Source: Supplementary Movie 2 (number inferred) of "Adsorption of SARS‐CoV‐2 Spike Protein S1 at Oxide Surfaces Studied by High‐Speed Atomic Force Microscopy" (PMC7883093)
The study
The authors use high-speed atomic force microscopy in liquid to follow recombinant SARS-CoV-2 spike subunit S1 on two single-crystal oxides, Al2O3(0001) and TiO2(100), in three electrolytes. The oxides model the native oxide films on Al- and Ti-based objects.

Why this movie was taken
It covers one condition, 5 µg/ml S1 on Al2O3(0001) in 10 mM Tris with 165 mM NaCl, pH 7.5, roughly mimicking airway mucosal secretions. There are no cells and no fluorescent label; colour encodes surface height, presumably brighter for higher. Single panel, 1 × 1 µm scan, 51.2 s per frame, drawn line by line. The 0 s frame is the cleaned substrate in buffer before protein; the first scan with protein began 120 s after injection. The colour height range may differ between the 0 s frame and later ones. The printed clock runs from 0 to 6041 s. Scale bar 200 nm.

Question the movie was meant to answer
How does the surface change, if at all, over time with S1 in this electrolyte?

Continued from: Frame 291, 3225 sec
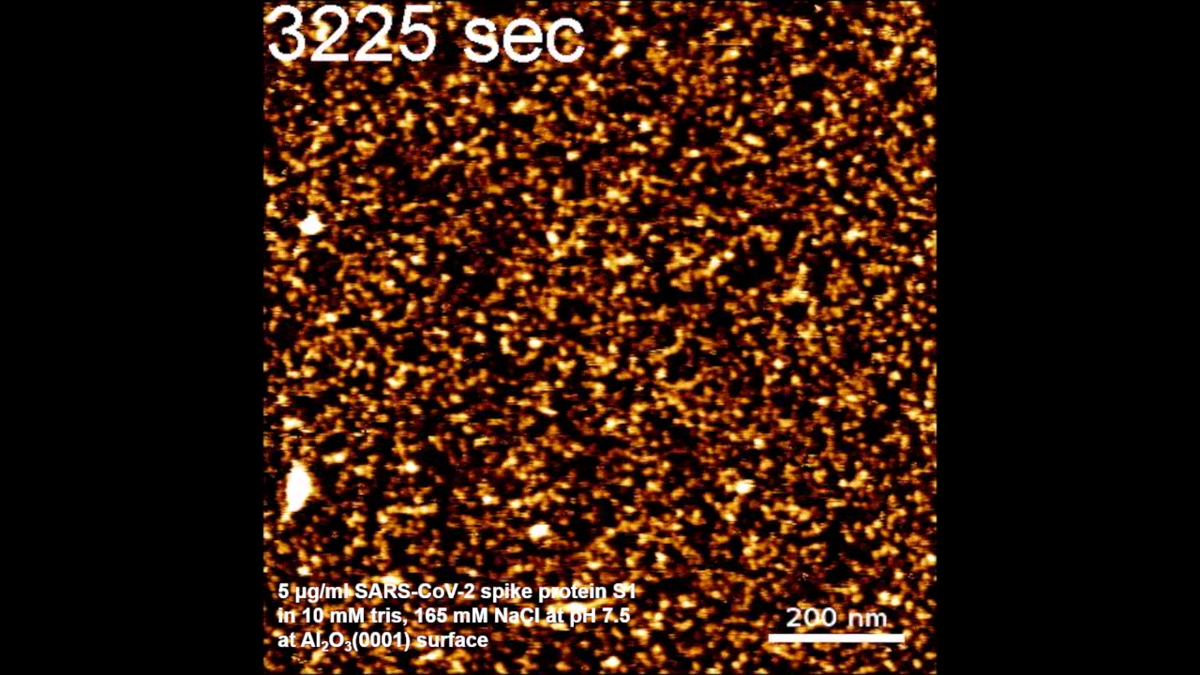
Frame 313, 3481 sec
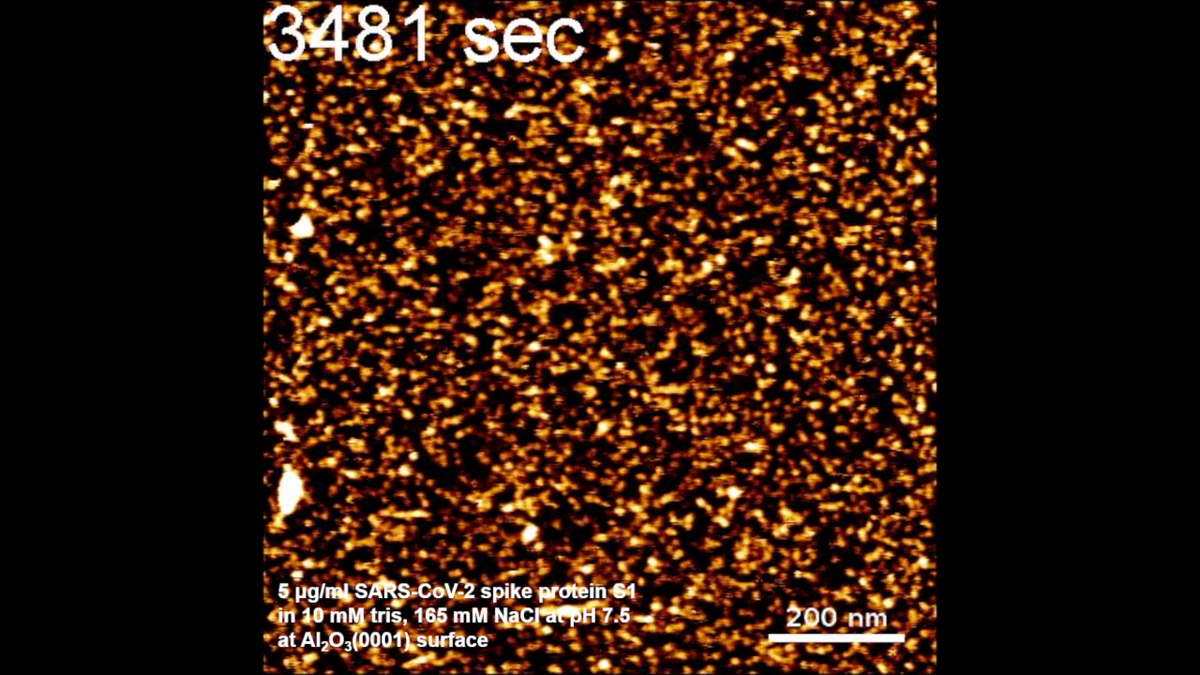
The S1 layer remains on its plateau: coverage shows no gain beyond scan-to-scan flicker, and oxide-level gaps persist. The rod-like particle in the upper right and several other tall particles keep their places apart from shared drift, so part of the population stays firmly anchored.

Small clumps are still being remodelled. The tall particle that appeared at 3225 s, left of the short row, is retained in every scan, so it was a lasting addition. By 3379 s it has a second lobe below it, and the pair persists to 3481 s. The small clump just above the largest aggregate also becomes fuller from about 3328 s and forms a slanting, elongated mass that persists. Both probably gained S1 or other material from solution or from neighbours, although rearrangement or tip transfer is possible.

The largest aggregate still does not clearly grow, so these gains remain local and do not indicate general clustering or a second layer.

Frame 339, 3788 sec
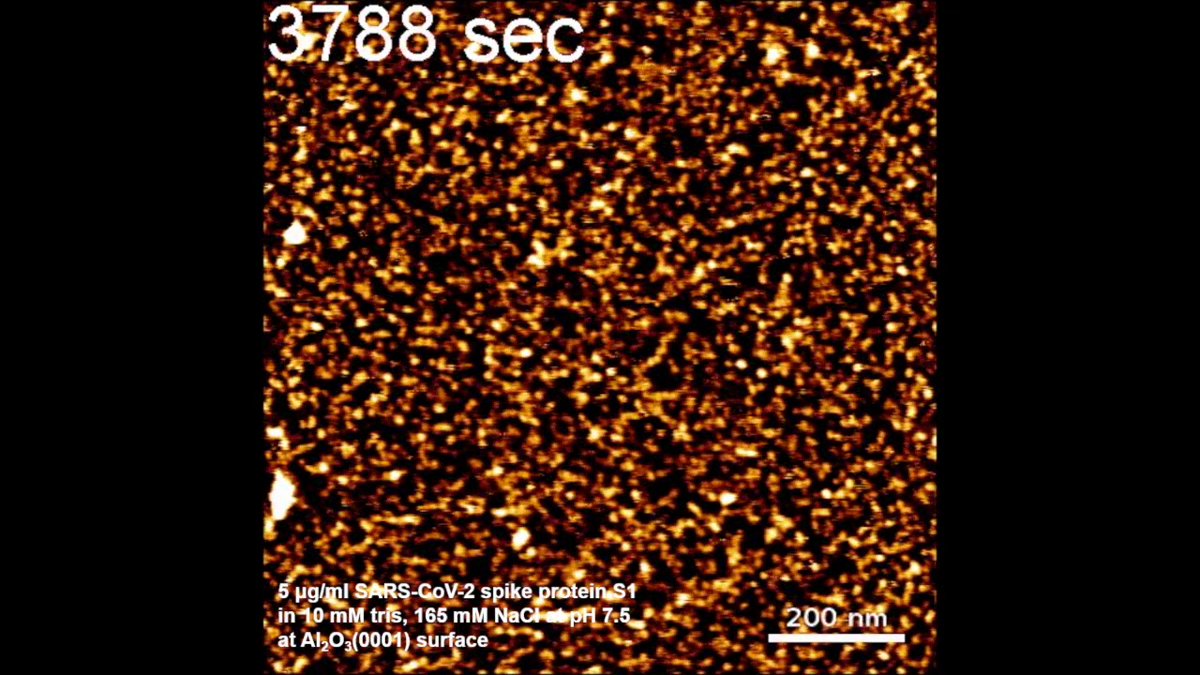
The S1 layer remains on its plateau, with no gain in coverage beyond scan-to-scan flicker, while a few tall particles are still gained and lost. A clump near the upper right edge appears at 3532 s, followed by a second beside it at 3584 s; both persist, so they are probably small oligomers or clumps that landed and stuck.

Other S1 positions lose height. A tall particle at right of centre fades into a thin upright chain after about 3532 s. The two-lobed addition left of the short row lasts until 3737 s, then looks lower, and the rod-like particle becomes dim and bent by 3788 s, so it was less firmly anchored than it seemed. Desorption, flattening or tip disturbance could each explain these losses. They are exceptions: nearly all tall particles can be found again from one scan to the next.

One oxide-level gap, roughly 35–40 nm wide, stays open beside the central network. It should hold several S1 molecules, so small gap size alone cannot explain the plateau. Because most attached S1 stays put, generally weak binding is not a good explanation either; poor local sites or tip clearing probably contribute.

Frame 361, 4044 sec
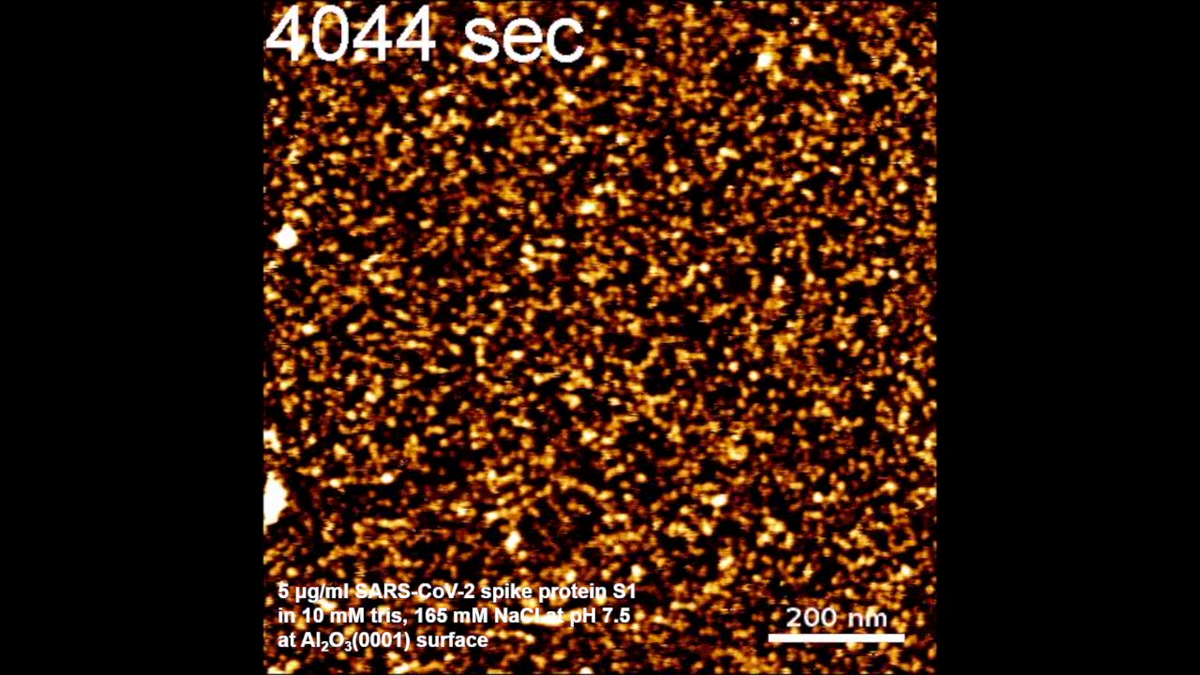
The S1 layer remains on its plateau: coverage changes no more than the scan-to-scan flicker, and the oxide is still exposed between chains. The two clumps that landed near the upper right are still present at 4044 s, as are two neighbouring particles beside the central gap, so both late arrivals and older particles can stay bound for minutes.

The network between them keeps rearranging. A slanting chain along the central gap loses its upper part after 3840 s, while its lower part persists. A short bright row to its lower right becomes a broader, rounder and less tall clump from about 3942 s, which suggests S1 was rearranged there or joined by neighbours, though tip pushing is possible. By 4044 s particles also thin out beside the bottom-centre clump, but one scan cannot show lasting loss.

The central gap stays open, further weakening the idea that lack of space alone limits uptake. The largest aggregate is drifting out of view, so its size can no longer be judged.

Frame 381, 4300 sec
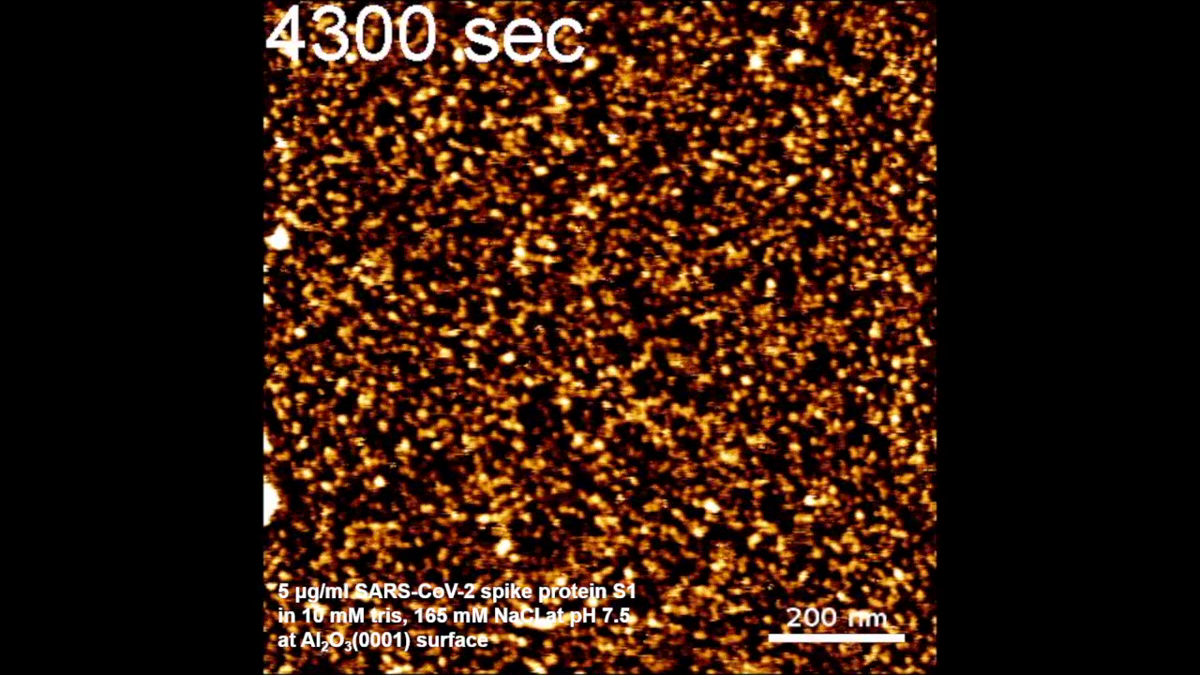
The S1 layer remains on its plateau, with changes in coverage no larger than scan-to-scan flicker, but S1 is lost from one patch: just above the central gap, particles thin out from about 4096 s and by 4198 s leave a second oxide-level gap, about 40 nm wide, that has not refilled by 4300 s. The central gap itself also stays open, and the branching S1 network below it and the two neighbouring particles to its right remain recognisable in every scan. The two late-arriving clumps near the upper right persist too, having now stayed bound for more than ten minutes.

Local rearrangement continues around these held positions. The sparse patch beside the bottom-centre clump is still there at 4300 s, so the earlier loss was not a one-scan effect. S1 there probably left or was swept aside and has not been replaced, although tip contact beside the tall clump could keep it clear. Above and right of the central gap, an irregular group takes on a narrower, row-like form by about 4147 s that lasts to 4300 s, probably through shuffling or exchange. The clump below and right of the gap brightens and then dims, so lasting growth is not supported.

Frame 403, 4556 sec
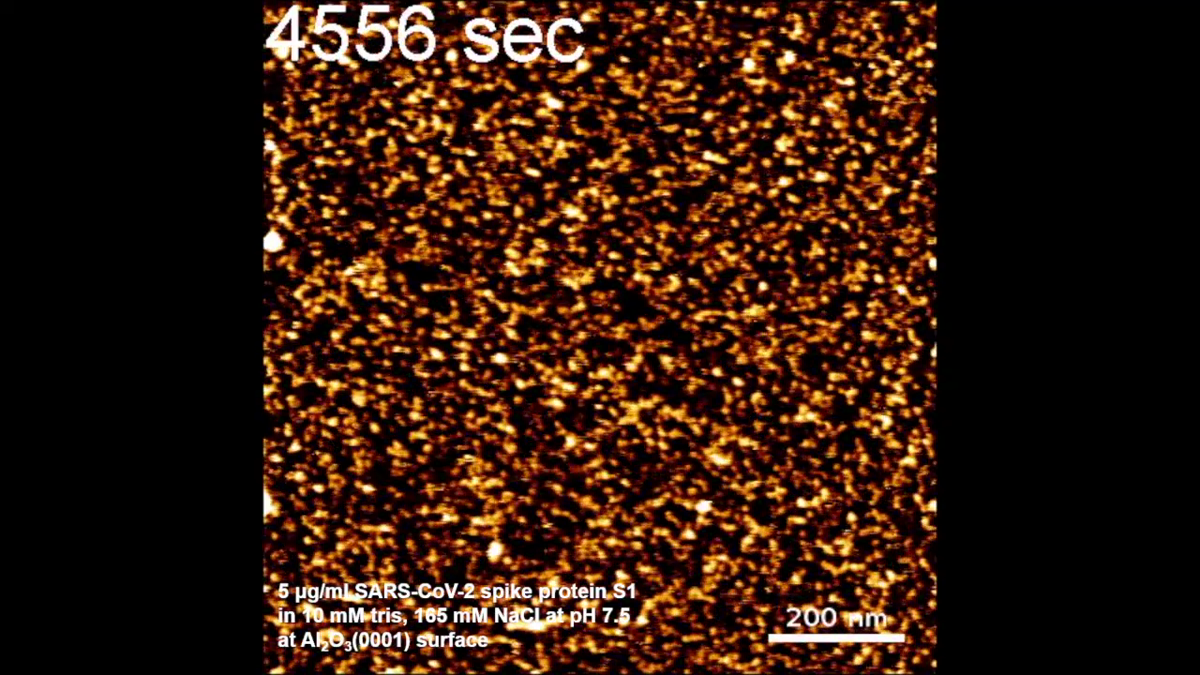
The S1 layer remains on its plateau: coverage changes no more than scan-to-scan flicker, and bare oxide still separates the chains. The two late-arriving clumps near the upper right, the bottom-centre clump and a tall particle left of centre remain in every scan, so these attachments are holding for minutes.

Some S1 positions lose material or height without visible replacement. A gap to the right of the ring-like group in the left half is wider from about 4454 s and still open at 4556 s. The chain bordering the central gap thins by about 4403 s, leaving that gap broader above the branching network, which persists. The bright group left of centre becomes fuller at 4352–4403 s, then lower by 4505–4556 s. S1 there may have desorbed, flattened, moved to neighbours or been displaced by the tip.

Because overall coverage does not visibly fall, small gains elsewhere probably offset these losses. That gaps widen and are not promptly refilled again suggests that available space alone does not set uptake.

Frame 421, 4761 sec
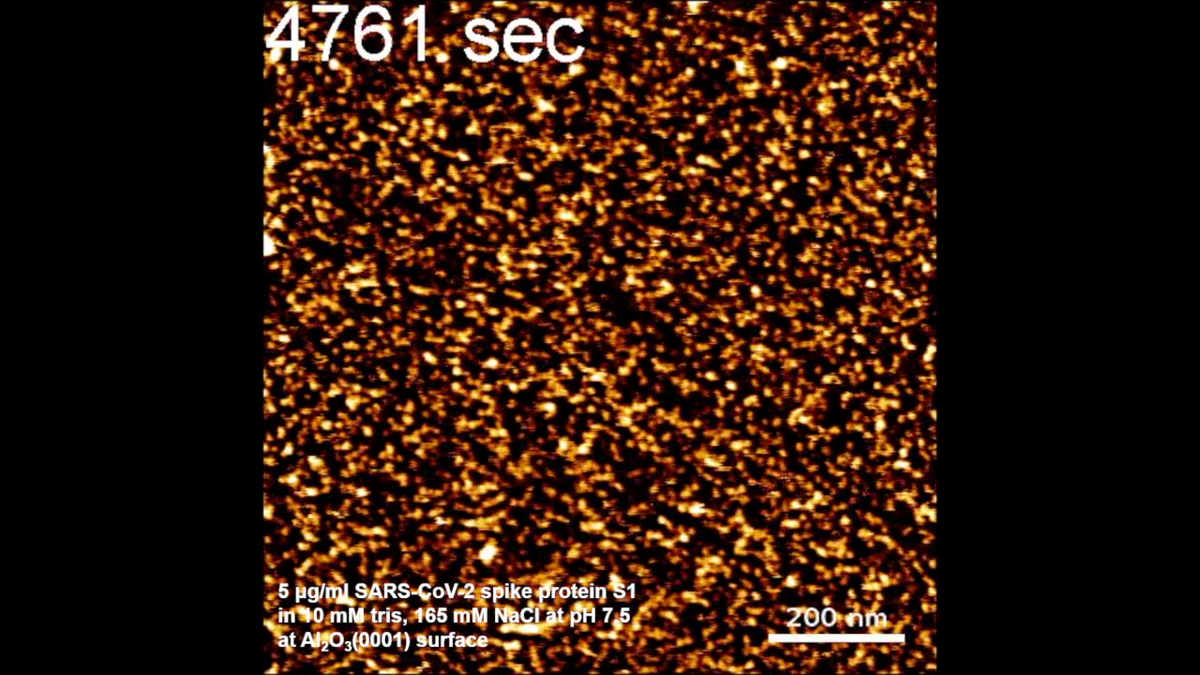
The S1 layer remains on its plateau, with coverage changing no more than scan-to-scan flicker, but some exposed oxide is being reoccupied. The lower right part of the widened central gap gains small, ragged particles by 4608 s and remains partly filled through 4761 s, while a dark core persists above it. This qualifies the previous note: some widened gaps do refill within minutes. S1 may have landed there from solution or shifted in from neighbours, and the ragged outlines suggest loose attachment.

Nearby S1 is rearranged in the opposite direction. The branching network below the gap thins by 4710–4761 s into a more broken slanting chain, and the clump to its lower right becomes lower from about 4710 s, so even long-retained groups can lose or flatten material, possibly with help from the tip. The upper right pair and bottom-centre clump stay bound. Local gains and losses still fit a roughly balanced layer rather than a frozen one.

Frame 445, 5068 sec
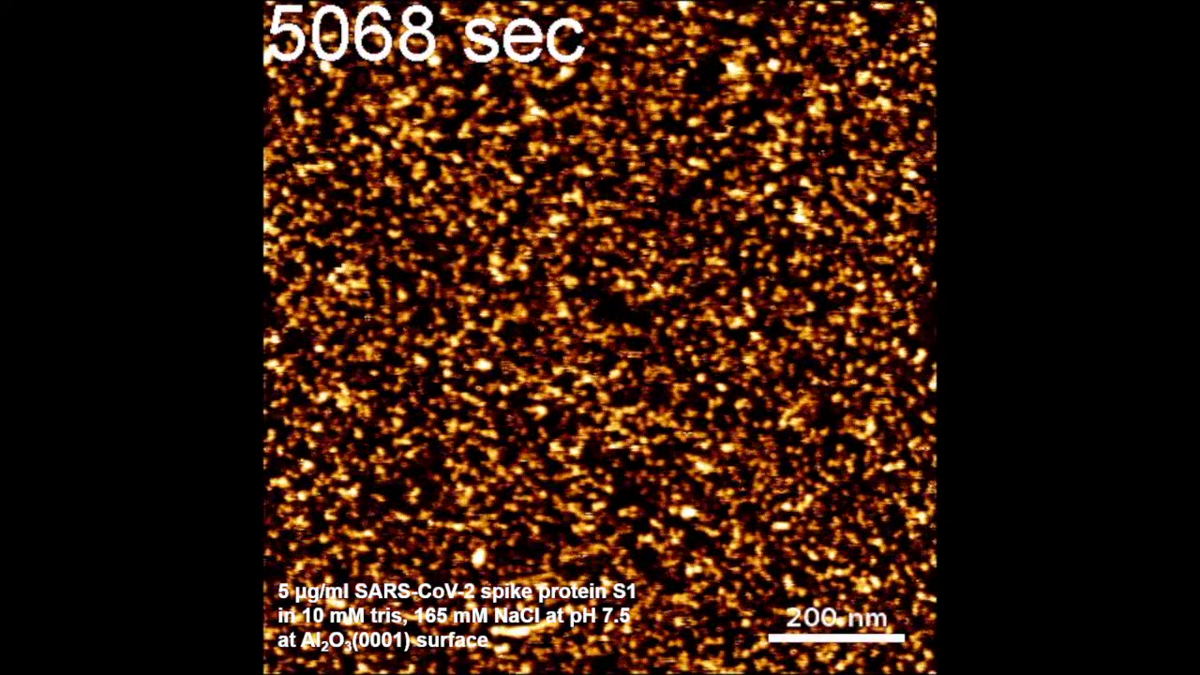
The S1 layer stays on its plateau, with any change in coverage no larger than scan-to-scan flicker, yet it can still take on tall new material. A clump roughly 25 nm wide in the upper right is absent at 4966 s, present at 5017 s and retained at 5068 s. Its abrupt arrival again favours a small preformed clump landing from solution or coming off the tip over gradual gathering of neighbours. Its ragged outline suggests that it may be only loosely held.

Much of the older material stays anchored: the upper right pair, the bottom-centre clump and a tall particle with its neighbour left of centre persist through every scan. The group farther left takes on a clearer ring shape around an open centre by 5017–5068 s, probably because S1 shuffled locally or was nudged by the tip.

The dark core of the central gap remains unfilled and looks more distinct in the last two scans, so the partial refilling noted earlier has not closed it.

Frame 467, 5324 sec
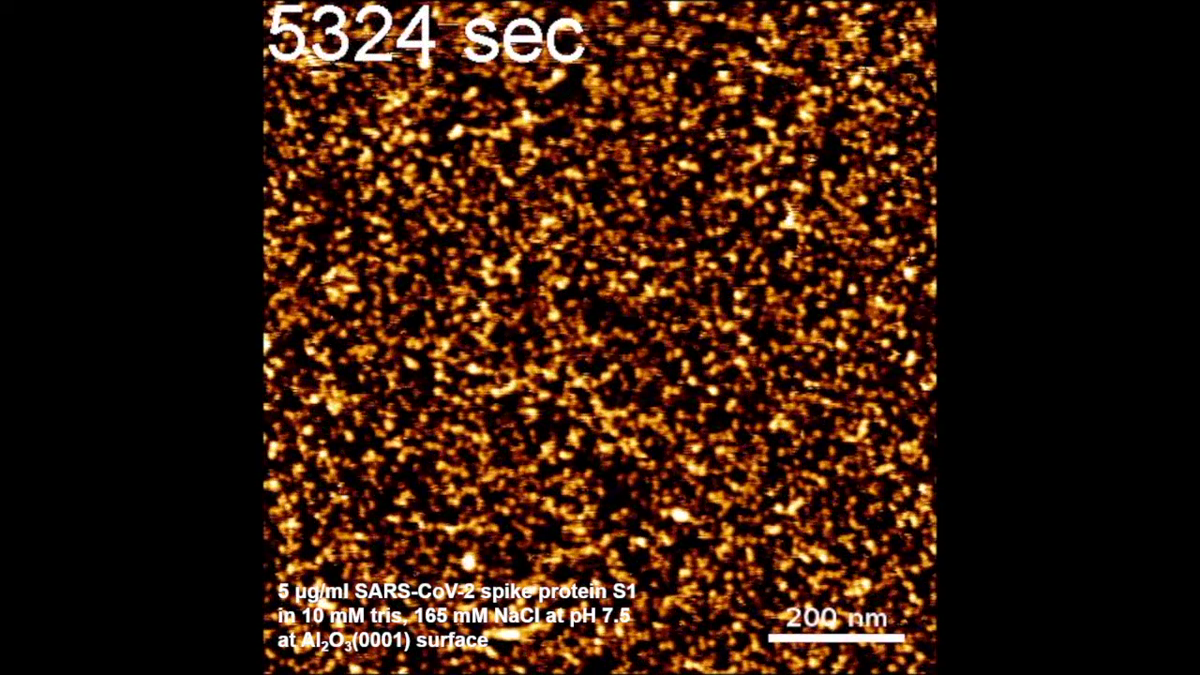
The S1 layer stays on its plateau, with no change in coverage beyond scan-to-scan flicker and bare oxide still showing between chains. The tall clump that arrived in the upper right at 5017 s is still there at 5324 s, so it was a lasting addition. It remains ragged and varies in height, as expected for material that is held but still rocks under the tip.

Smaller groups keep rearranging around anchored ones such as the bottom-centre clump. In the left half, the ring-like group loses its clear open centre and is a more compact patch by 5273–5324 s, so its ring shape was temporary rather than an ordered S1 assembly. Above it, one particle becomes taller from about 5273 s, probably by gaining or reorienting S1. Below the central gap, the slanting chain looks more continuous from about 5273 s, so the earlier thinning was partly reversible.

The older upper right pair looks lower at 5324 s, but streaky scanning there means loss is not established.

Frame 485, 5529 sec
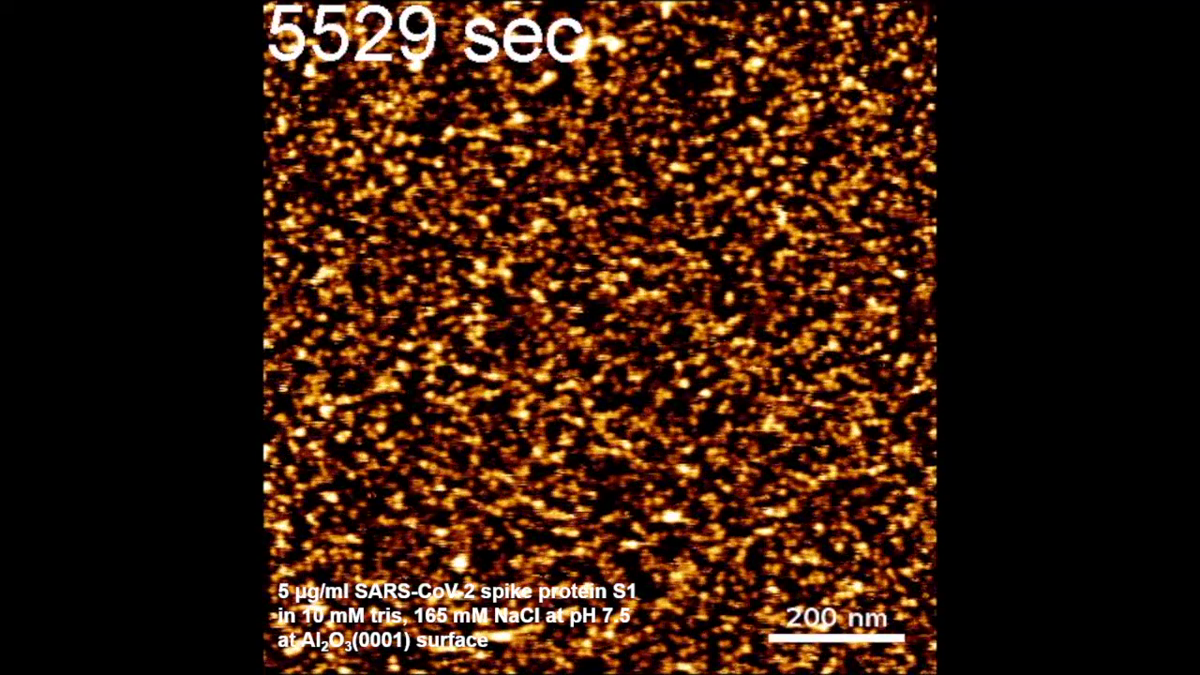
The S1 layer remains on its plateau: coverage changes no more than scan-to-scan flicker, and oxide-level gaps persist. From about 5376–5427 s, particles across the whole field look drawn out along the scan direction. A change this simultaneous and aligned is better explained by an altered tip or stronger dragging than by S1 assembling into rows, so new chains here should not be read as protein association.

Some changes still stand out. Of the upper right pair, the clump that arrived first drops to the level of its surroundings at 5376 s and does not return, so it left, flattened or was knocked away after about half an hour of attachment; its partner stays. In the same scan, ragged particles appear in the dark core of the central gap, which stays partly covered through 5529 s, so a gap that was open for about 20 minutes can still accept S1, whether newly landed or pushed in. A compact tall particle also appears in the lower left by 5376 s and remains, probably a small clump that landed or was assembled locally. Above it, a broad patch contracts to a compact spot by 5427–5529 s. The tall clump that arrived at 5017 s is somewhat lower from about 5478 s, perhaps because of the tip change. The bottom-centre clump stays anchored.

